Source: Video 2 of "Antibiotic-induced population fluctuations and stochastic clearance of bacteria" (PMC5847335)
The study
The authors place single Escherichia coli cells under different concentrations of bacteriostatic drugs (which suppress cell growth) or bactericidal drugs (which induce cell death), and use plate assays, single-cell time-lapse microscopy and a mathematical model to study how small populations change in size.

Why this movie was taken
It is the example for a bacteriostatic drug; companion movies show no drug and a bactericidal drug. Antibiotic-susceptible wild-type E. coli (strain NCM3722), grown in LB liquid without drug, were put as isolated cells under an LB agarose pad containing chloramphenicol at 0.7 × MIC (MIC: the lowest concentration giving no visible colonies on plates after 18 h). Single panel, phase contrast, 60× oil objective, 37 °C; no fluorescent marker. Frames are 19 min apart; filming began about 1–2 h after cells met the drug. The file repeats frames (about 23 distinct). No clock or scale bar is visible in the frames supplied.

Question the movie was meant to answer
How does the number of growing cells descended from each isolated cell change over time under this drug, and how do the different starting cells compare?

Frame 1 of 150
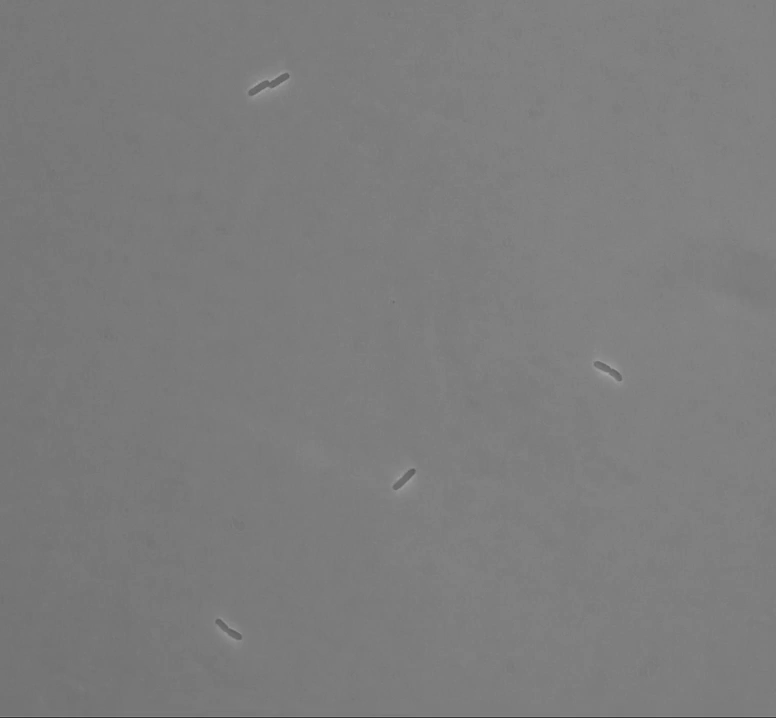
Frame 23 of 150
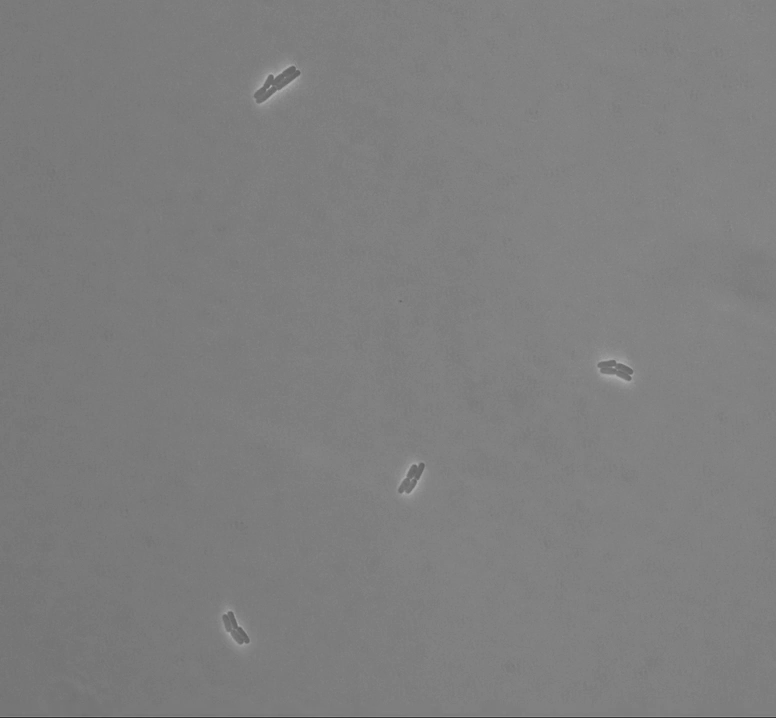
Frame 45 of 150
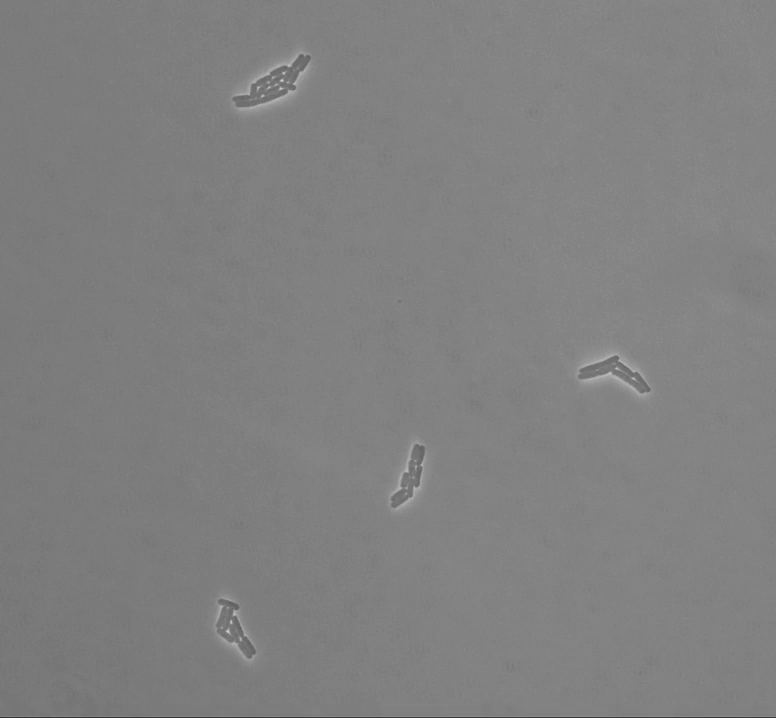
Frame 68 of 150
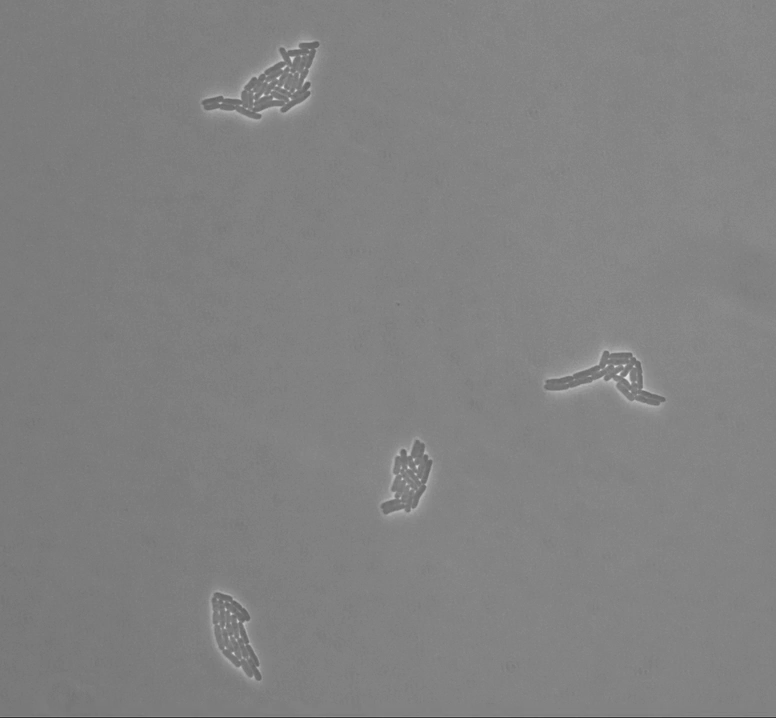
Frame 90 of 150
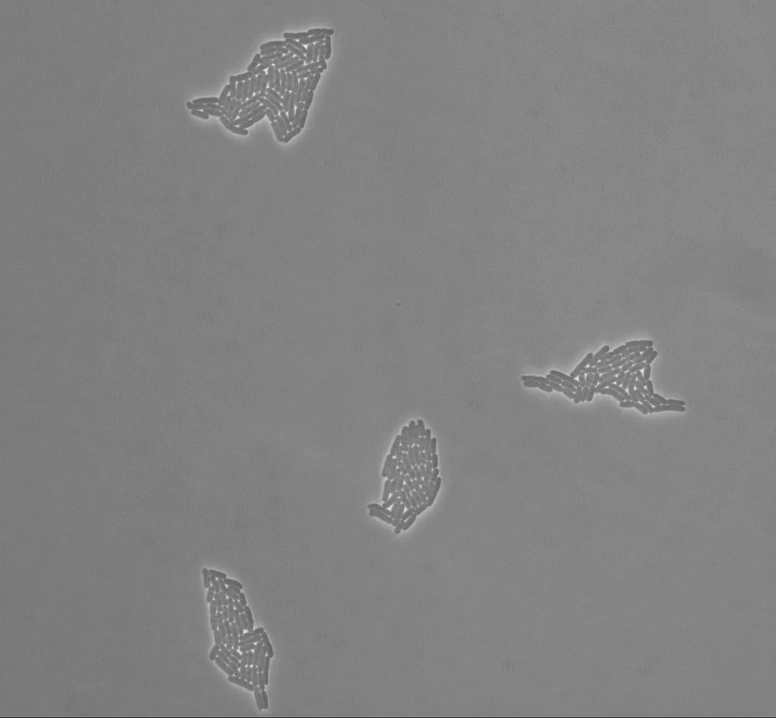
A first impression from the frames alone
Division timing seems to follow the end of the block, so early and late dividers may pair as cousins rather than sisters. Seen: in both lineages two daughters slide side by side (frame 17), and each then splits across its middle to give a 2×2 block (frame 23). By frames 33-45 one end pair divides a step before the other. In the V-shaped lineage the late pair first grows unusually long. Inference: because the septa cut across two parallel cells, the two cells at one end should be cousins, with their sisters at the other end. My earlier wording, 'sister pair', may therefore be wrong. Sliding also places an old pole beside a new pole at each end, so simple pole age would not pair them. Possible causes are off-centre septa giving both cells at one end a similar birth length, shared timing inherited by cousins, local contact or drug conditions, or chance in two small families.

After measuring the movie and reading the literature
Division order does not follow block ends
In small four-cell groups of E. coli slowed by chloramphenicol, cells divide at different moments, but in the four groups of this one movie the two cells at the same end were not better matched in timing than other pairs, so ordinary cell-to-cell variation is enough to explain it.

When E. coli divides on agar, the two daughters often slide side by side, and the next division cuts both across the middle to give a square of four. The first reader noticed that in two such squares one end seemed to divide before the other, and reasoned that cells at one end are cousins.

The test this needs came out against it. Matched early and late end pairs occur in 0 of 4 blocks on my best calls: three differ in another way and one is a tie. The other test, minute-scale imaging of many founders with and without drug, cannot be run here. The drug-free movie is sampled about once per generation and cefsulodin gives filaments.

The geometry is right in the three clear blocks: rows lie end to end, so sisters share a row and cousins share an end. The four-cell array is known (PMC2818839).

I dated each septum by the notch in the free cell edge and by eye. In the right, V-shaped block the four cells septate at steps 5, 6, 6 and 7; earliest and latest are sisters. In the middle block one cell leads and three follow. The bottom-left block septates within one interval. In the top block, assigned less securely, the earliest and latest cells share an end. Over eight pairs of each kind, timing differs by 5 steps for sisters, 7 for same-end cousins and 7 for diagonal cousins, or 6, 6, 6 with one borderline call moved.

One measurement leans the reader's way. At frame 45 the right end is visibly split while its lower-left cell is only constricting. The constriction is shallow but reproducible (0.75 px against 0.10 px before). If it were dated one step later, the right block would fit the end pattern, but all four blocks together would still be compatible with chance (P 0.33-0.56). The lower-right call is also uncertain by trace, though its septum is visible.

One late cell does grow long: 42.5 px undivided, against 32.3 px when its sister septated. Elongation is similar in most traced cells (doubling 45-50 min in 6 of 7), so septation varies more than growth. Whether length at birth sets the timing, as adder work suggests, stays open: the pooled correlation of -0.73 drops to -0.35 within blocks.

The paper plots colony counts, not division order, in the figures I opened. Sister and neighbour cells have been compared properly elsewhere. The cousin geometry stands; end-dependent timing is not shown in these 16 cells, and what causes the scatter was not tested.

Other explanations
1. Off-centre septa give both cells of one end a longer birth length, so that end divides first: about 6%. For: at step 3 the right-end cells of the right block measure 18.7 and 18.0 px against 17.3 and 16.2 px. Against: differences are near the ~1 px tip error; the shortest cell does not divide last; in the middle block the lengths at one end differ (15.3 and 18.0 px); block-centred length-timing r is only -0.35.
2. Timing shared by cousins: about 3%. For: PMC9822260 treats cousin correlations in bacterial lineages. Against: same-end and diagonal cousins have equal totals (7 and 7), not below sisters (5); a check.
3. Local contact or uneven drug at one end: about 4%. For: not excluded, no local measurement exists. Against: doubling times alike at both ends of the right block (45, 45, 45, 50 min) and no consistent end effect in the other blocks.
4. Paired cells are sisters after a second slide: about 2%. Against: at step 3 the rows lie end to end, joined where the mother's middle was; images 19 min apart cannot strictly exclude it.

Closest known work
Nearest overall: PMC2818839 (opened, passages): E. coli daughters on agar slide side by side and form 4-cell arrays after the second division. Same geometry; division order not addressed in the passages read.
PMC5895768 (opened, passages): adder account in which larger newborn siblings divide earlier. Possible source of part of the scatter; no position test.
PMC7932692 (opened, passages): sister E. coli compared with non-sister neighbours for cell-cycle memory. Closest test of kinship against shared place; channel device, no four-cell block.
PMC9822260 (opened, passages): interdivision-time correlations of sisters and cousins, including bacterial datasets; no block position in the passages read.
PMC5856753 (search result only): polar adhesion and microcolony shape.
Left as new: nothing established; only the untested idea that position in a block predicts division time.

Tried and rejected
Brightness along the cell axis as septum test: weak for touching cells (3-37 grey levels where a septum is visible); replaced by the free-edge notch, which recovers visible septa. First trace of right lower-right at step 6 missed a visible septum (0.25 px); re-traced 1.31 px through a hand-placed point, then jittered to 0.90 px with wide spread. A first version of the robustness test returned nothing and was rewritten. Permutation: the reader's two blocks are uninformative on best calls, since any pairing of their times gives the same total. Length-timing correlation: weakens when block averages are removed, so not claimed. Video 1 as control: too coarse. Video 3: filaments.

